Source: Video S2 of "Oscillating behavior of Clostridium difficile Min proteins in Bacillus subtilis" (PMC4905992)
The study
Min proteins help rod-shaped bacteria place the division septum at midcell. C. difficile is a strict anaerobe, which makes fluorescent protein imaging difficult, so the authors express its Min proteins in B. subtilis and examine their localization and their effects on cell division and sporulation.

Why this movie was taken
It shows live cells of strain IB1546, which lacks the host's own MinD and MinJ (MinJ links the host MinCD complex to DivIVA). The cells carry C. difficile MinD fused to YFP (yellow; IPTG-inducible) and untagged C. difficile MinE (xylose-inducible). Only YFP-MinD is visible; MinE is not labelled. The text gives induction with 0.1 mM IPTG and 0.02% xylose. Fluorescence microscopy, single panel with many cells. Scale bar 5 µm. A number at lower right runs from 1 to 11 in the frames supplied; its unit is not given, and the frame interval is not stated.

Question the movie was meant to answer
Where is C. difficile YFP-MinD in these cells when MinE is also present, and does its distribution change over time?

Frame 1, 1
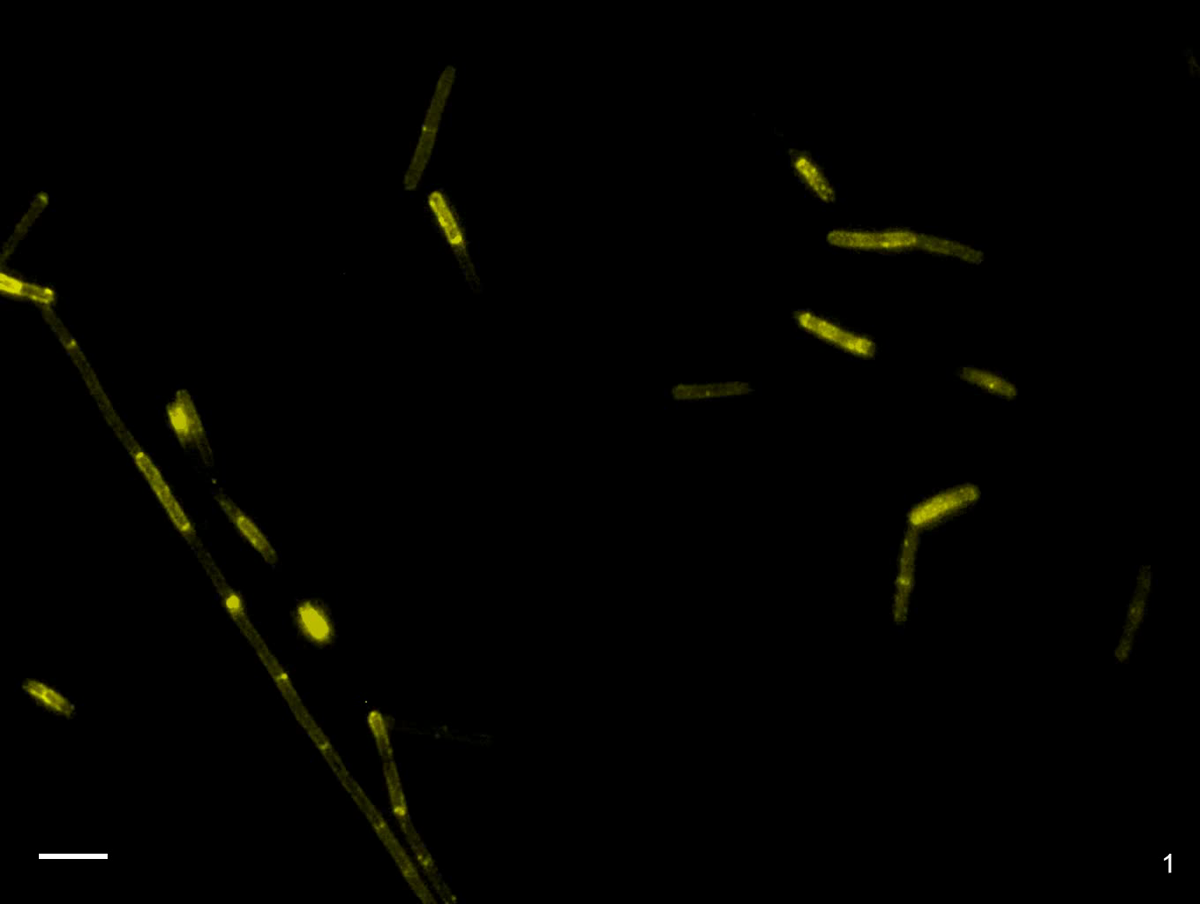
MinD is an ATPase that, in its ATP-bound form, dimerises and sits on the inner face of the membrane, where it recruits MinC to block FtsZ assembly away from midcell. In E. coli, MinE triggers MinD's ATP hydrolysis and release, and cycles of release and rebinding sweep MinD from pole to pole. B. subtilis has no MinE; its MinJ instead links MinD to DivIVA, so MinD can still exchange but marks poles and septa without oscillating. These cells lack host MinD and MinJ, so the movie tests whether C. difficile MinE can set C. difficile MinD moving without that link.

At the start, YFP-MinD is at least partly membrane-bound: several cells show bright edges around a dimmer interior, with extra signal at some poles and in bands or spots across the long chain, probably at septa, where two membranes lie back to back. A very bright, roughly 1 µm body in the chain may be a minicell, the product of misplaced division, or a dense MinD cluster. Beside the long chain, MinD also forms dense patches up to about 3 µm long, lying in a line with dark gaps between them. They could be separate cells, or MinD zones in a longer filament whose other stretches are nearly empty. Some cells are bright at one end only, as an oscillation snapshot would be, but a single frame cannot separate that from fixed asymmetry.

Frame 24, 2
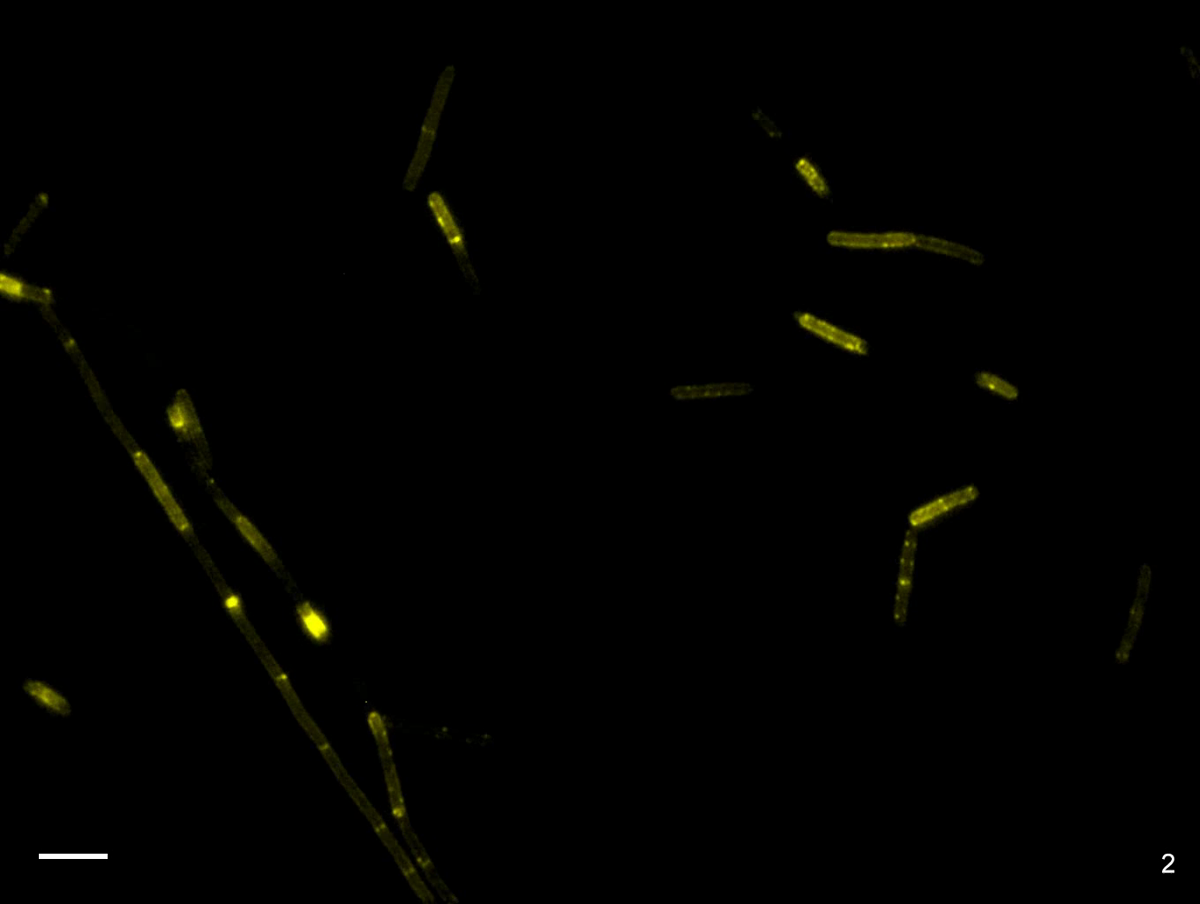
MinD mostly keeps its position over this interval, with no clear transfer from one pole to the other. The bands across the long chain stay put, as does its very bright compact body, so these are not brief accumulations caught in passing. Stable bands fit MinD held at septa, or simply doubled membrane there. As host MinJ is absent, any retention must come from something else, perhaps MinD's own affinity for membrane.

Almost every cell dims together, by about a quarter, and several now show MinD as a thin, spotted rim. A change that uniform is probably focus or overall brightness, not MinD leaving the membrane. Against it, a few dense MinD patches change at their edges. The bright cell at right loses signal from the end facing its small neighbour, while that neighbour's patch moves outward, away from it; a faint new streak also appears beyond the small bright cell at upper right. The middle patch of the row beside the long chain lengthens a little. These could be the first signs of MinD relocating, but over a single step they are too slight to call. With the interval unknown, a whole number of oscillation cycles could also go unseen.

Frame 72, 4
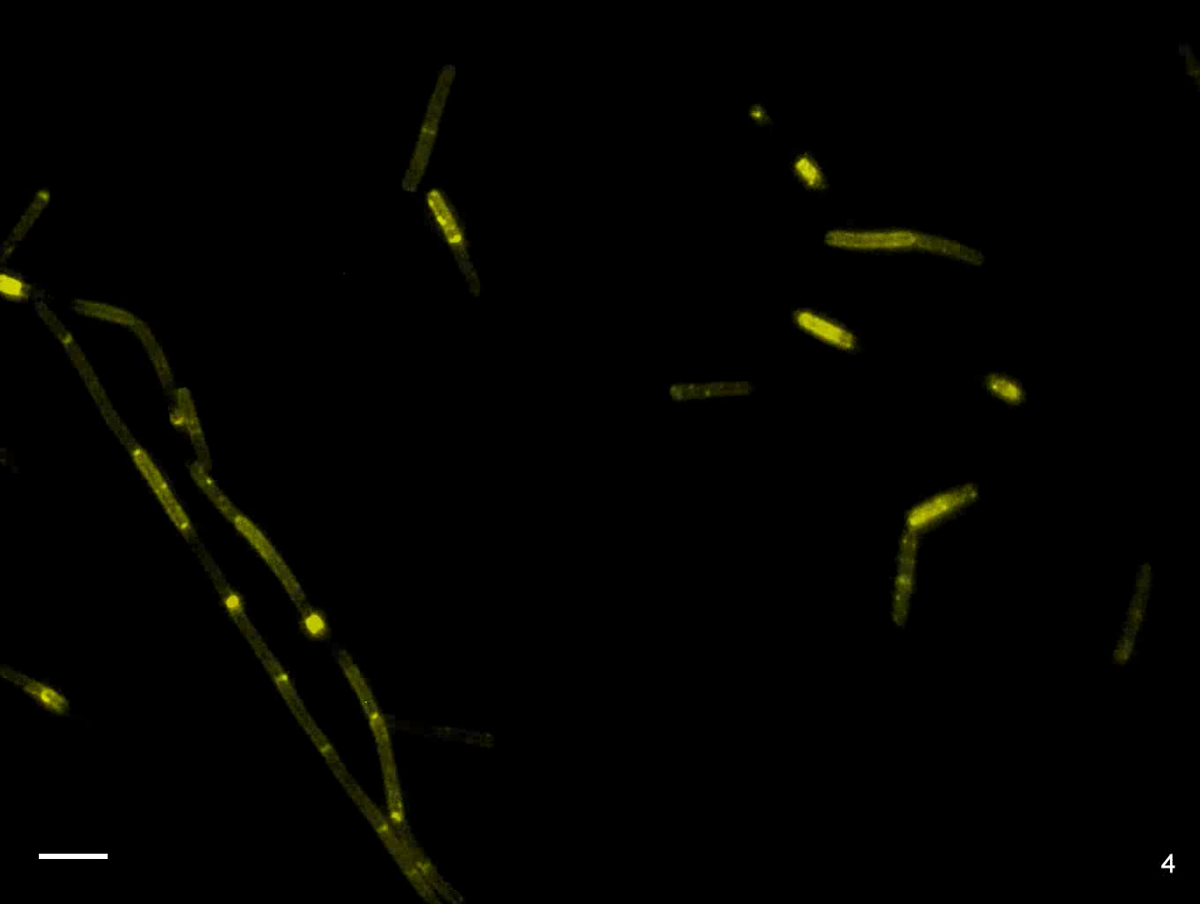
YFP-MinD is now redistributing, in one part of the field and not another. In the row beside the long chain, the dense compact patch loses more than half its MinD while its neighbours gain: the zone above it roughly doubles in length toward it, and new, dimmer rods of MinD fill a curved stretch nearer the field edge and a stretch below the patch that was dark. What looked like separate bodies therefore reads better as MinD zones along a long filament, some emptying as those between them fill. MinE-stimulated ATP hydrolysis would release MinD from the old zones, and ATP-bound MinD would rebind where MinE is scarce; MinE itself is not visible, so that cause is inferred.

On the right, the bright cell's MinD pulls back from one end, and a distinct spot has grown from the faint streak beyond the small bright cell at upper right. Cells look brighter in general than at clock 2, but that common change is far too small to explain a zone appearing from darkness, and it cannot make one patch shrink while the next one lengthens.

The long chain's cross-bands and compact bright body hold their places, as does the rim-and-septum pattern near the top centre. MinD there is either retained or replaced as fast as it leaves.

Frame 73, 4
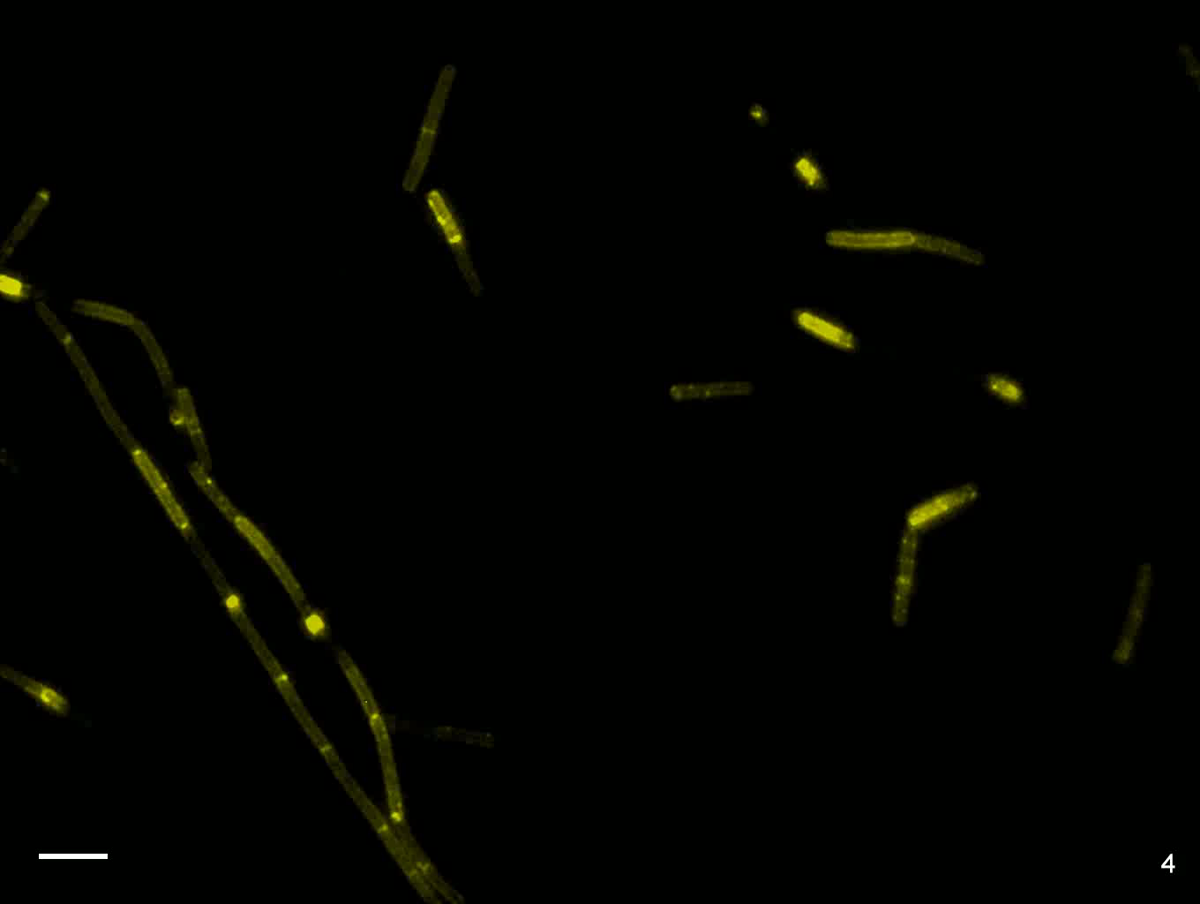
YFP-MinD shows no redistribution here: every rim, cross-band and compact body keeps its place and relative brightness. The movie's clock still reads 4, so this is probably the same time point shown again. It therefore adds no independent evidence that MinD is static, and it neither supports nor rules out oscillation. The slight differences in sharpness along the paired chains are no larger than image-compression noise and should not be read as MinD binding to or leaving the membrane.

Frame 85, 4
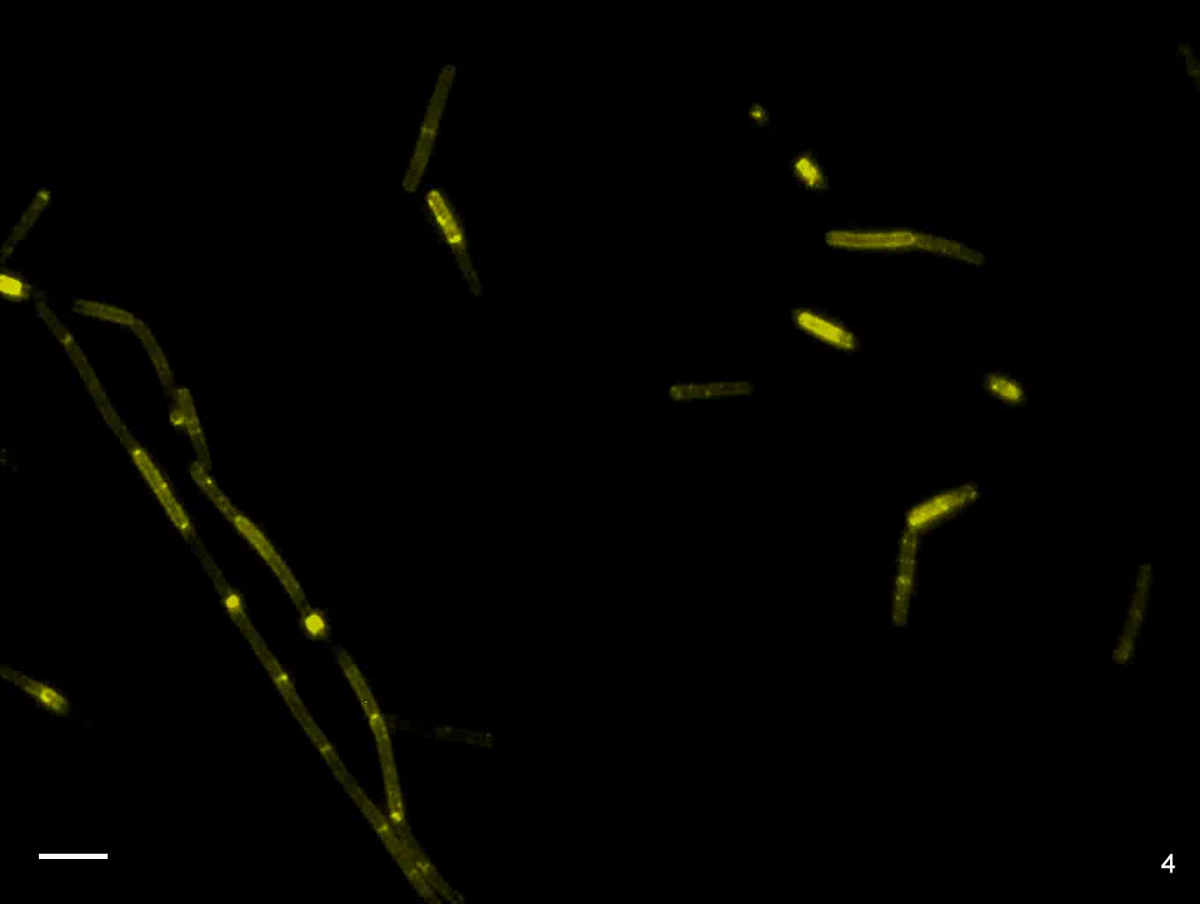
YFP-MinD did not visibly redistribute: its rims, cross-bands, spots and compact bodies match the previous frame in both chains and in the separate cells. The movie's clock still reads 4, so this is most likely the same exposure held on screen, and it says nothing new about how long MinD stays at any site or whether MinE is driving it. Whether MinD is anchored, exchanging in place or oscillating can only be judged when the clock advances.

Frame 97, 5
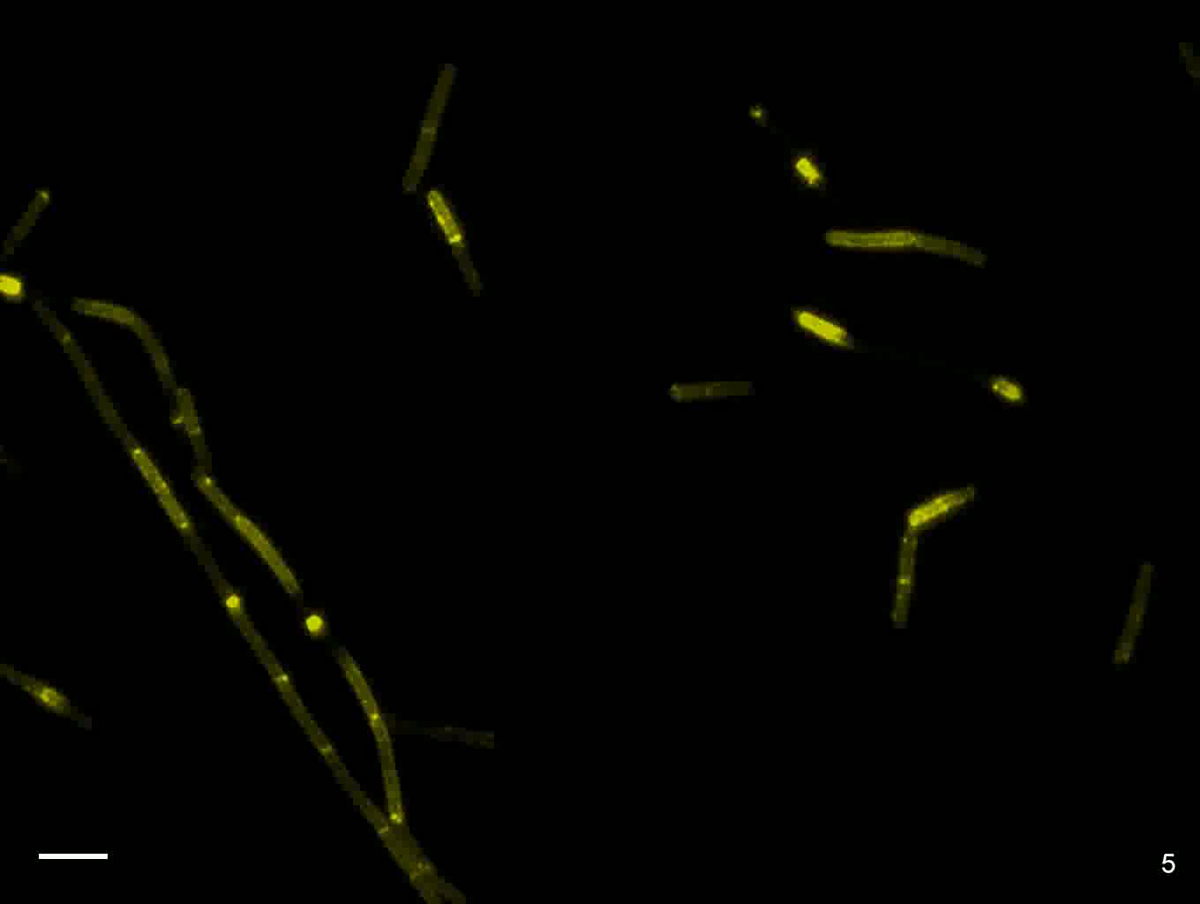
YFP-MinD keeps relocating as the clock advances, by smaller amounts than between clocks 2 and 4 but in the same directions. In the second chain, the compact body loses about a quarter of its remaining MinD while the curved zone gains a similar fraction and the zones on either side of the body also strengthen. Continued loss and gain in alternating zones is what MinE-driven release and rebinding would give, and a drift in focus would not be expected to sort the zones this way.

On the right, MinD withdraws a little further from the lower end of the bright cell, and from the outer arm of the bent pair's bright cell. In the short cell near the field edge the dense middle patch dims as faint signal appears on its far side. The straight chain's septum-like bands and compact body stay put, so its MinD is retained or exchanges in place. Rims look coarser in every cell at once, which is lost image detail and not MinD leaving the membrane.

Very faint MinD now spans the gap between the bright cell on the right and the small bright one beyond it. The two patches may therefore belong to one filament, or to joined cells with little MinD bound between them.

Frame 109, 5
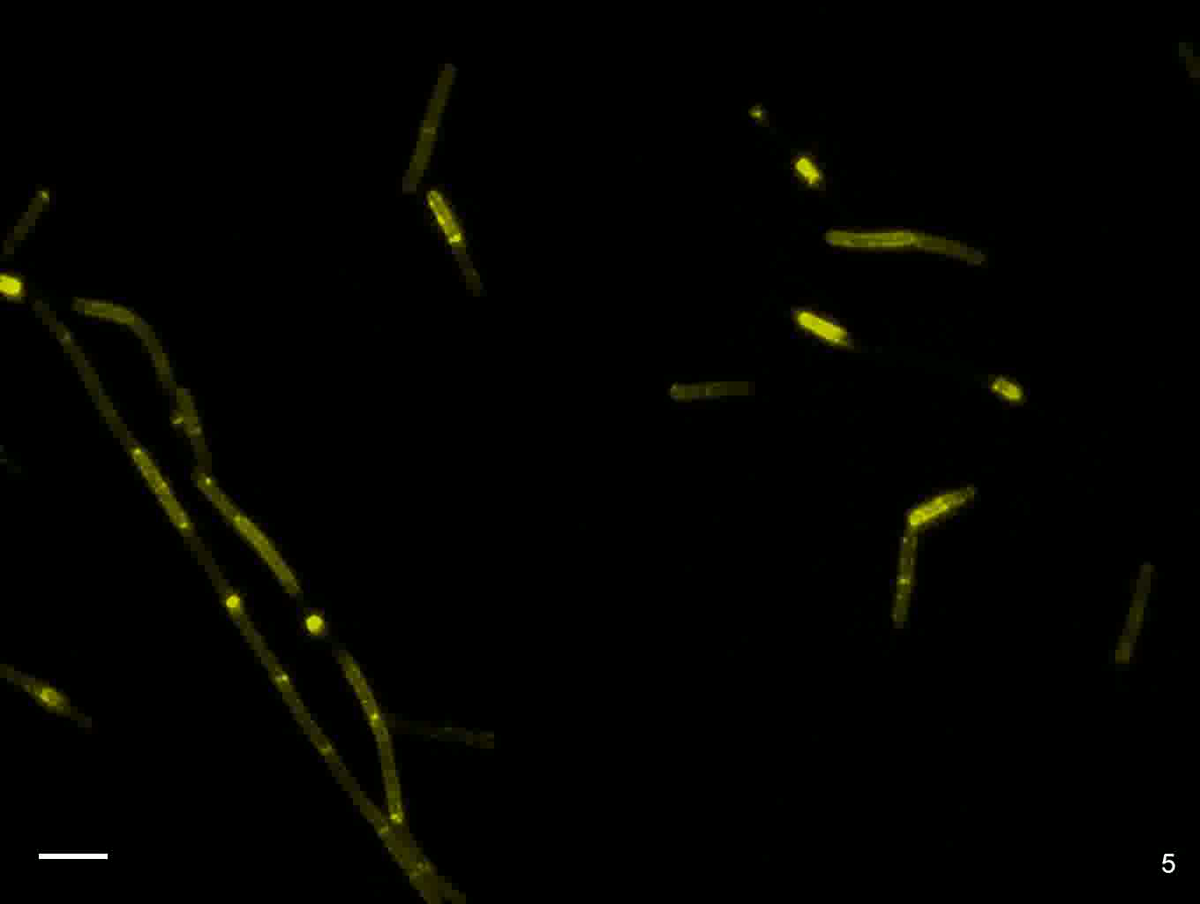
YFP-MinD did not visibly redistribute: the septum-like bands, polar spots, spotted rims, curved zone and both compact bodies in the paired chains match the previous frame. The movie's clock still reads 5, so this is most likely the same exposure held on screen. It adds no evidence about how long MinD stays at a site or whether MinE is cycling it on and off the membrane.

The very faint MinD between the bright cell on the right and the small one beyond it is still there, just above background. Because this is the same exposure, its persistence is not a second observation, and whether those two patches belong to one filament stays open.

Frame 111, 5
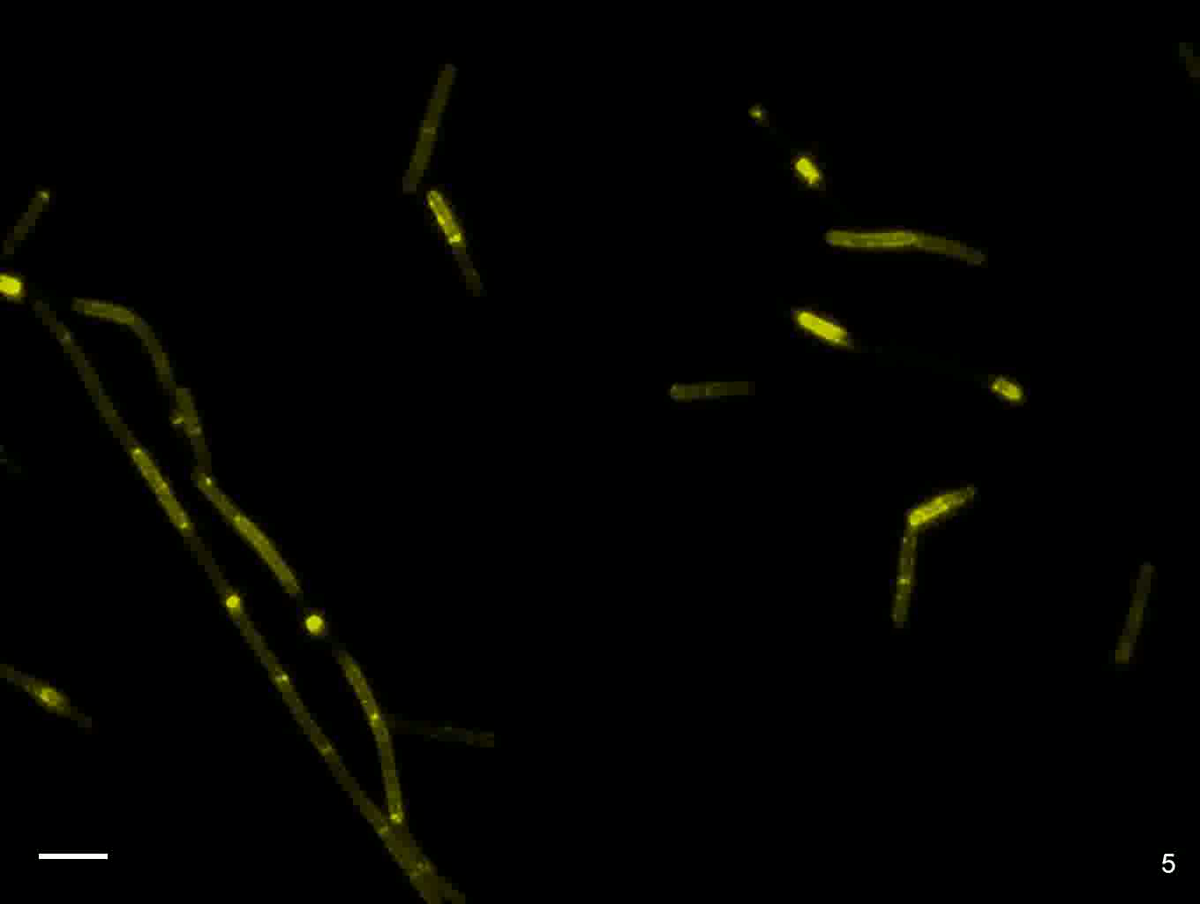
YFP-MinD did not visibly redistribute: the septum-like bands, the polar spots, the spotted rims and both compact bodies in the paired chains all hold their place and relative brightness, and no cell on the right shifts its signal from one end to the other. The movie's clock still reads 5, so this is most likely the same exposure held on screen. It adds nothing about how long MinD stays at a site, or whether MinE is driving it on and off the membrane. The evidence on that still comes from the steps where the clock advanced, which show zones emptying and filling in the second chain beside steady bands in the straight one.

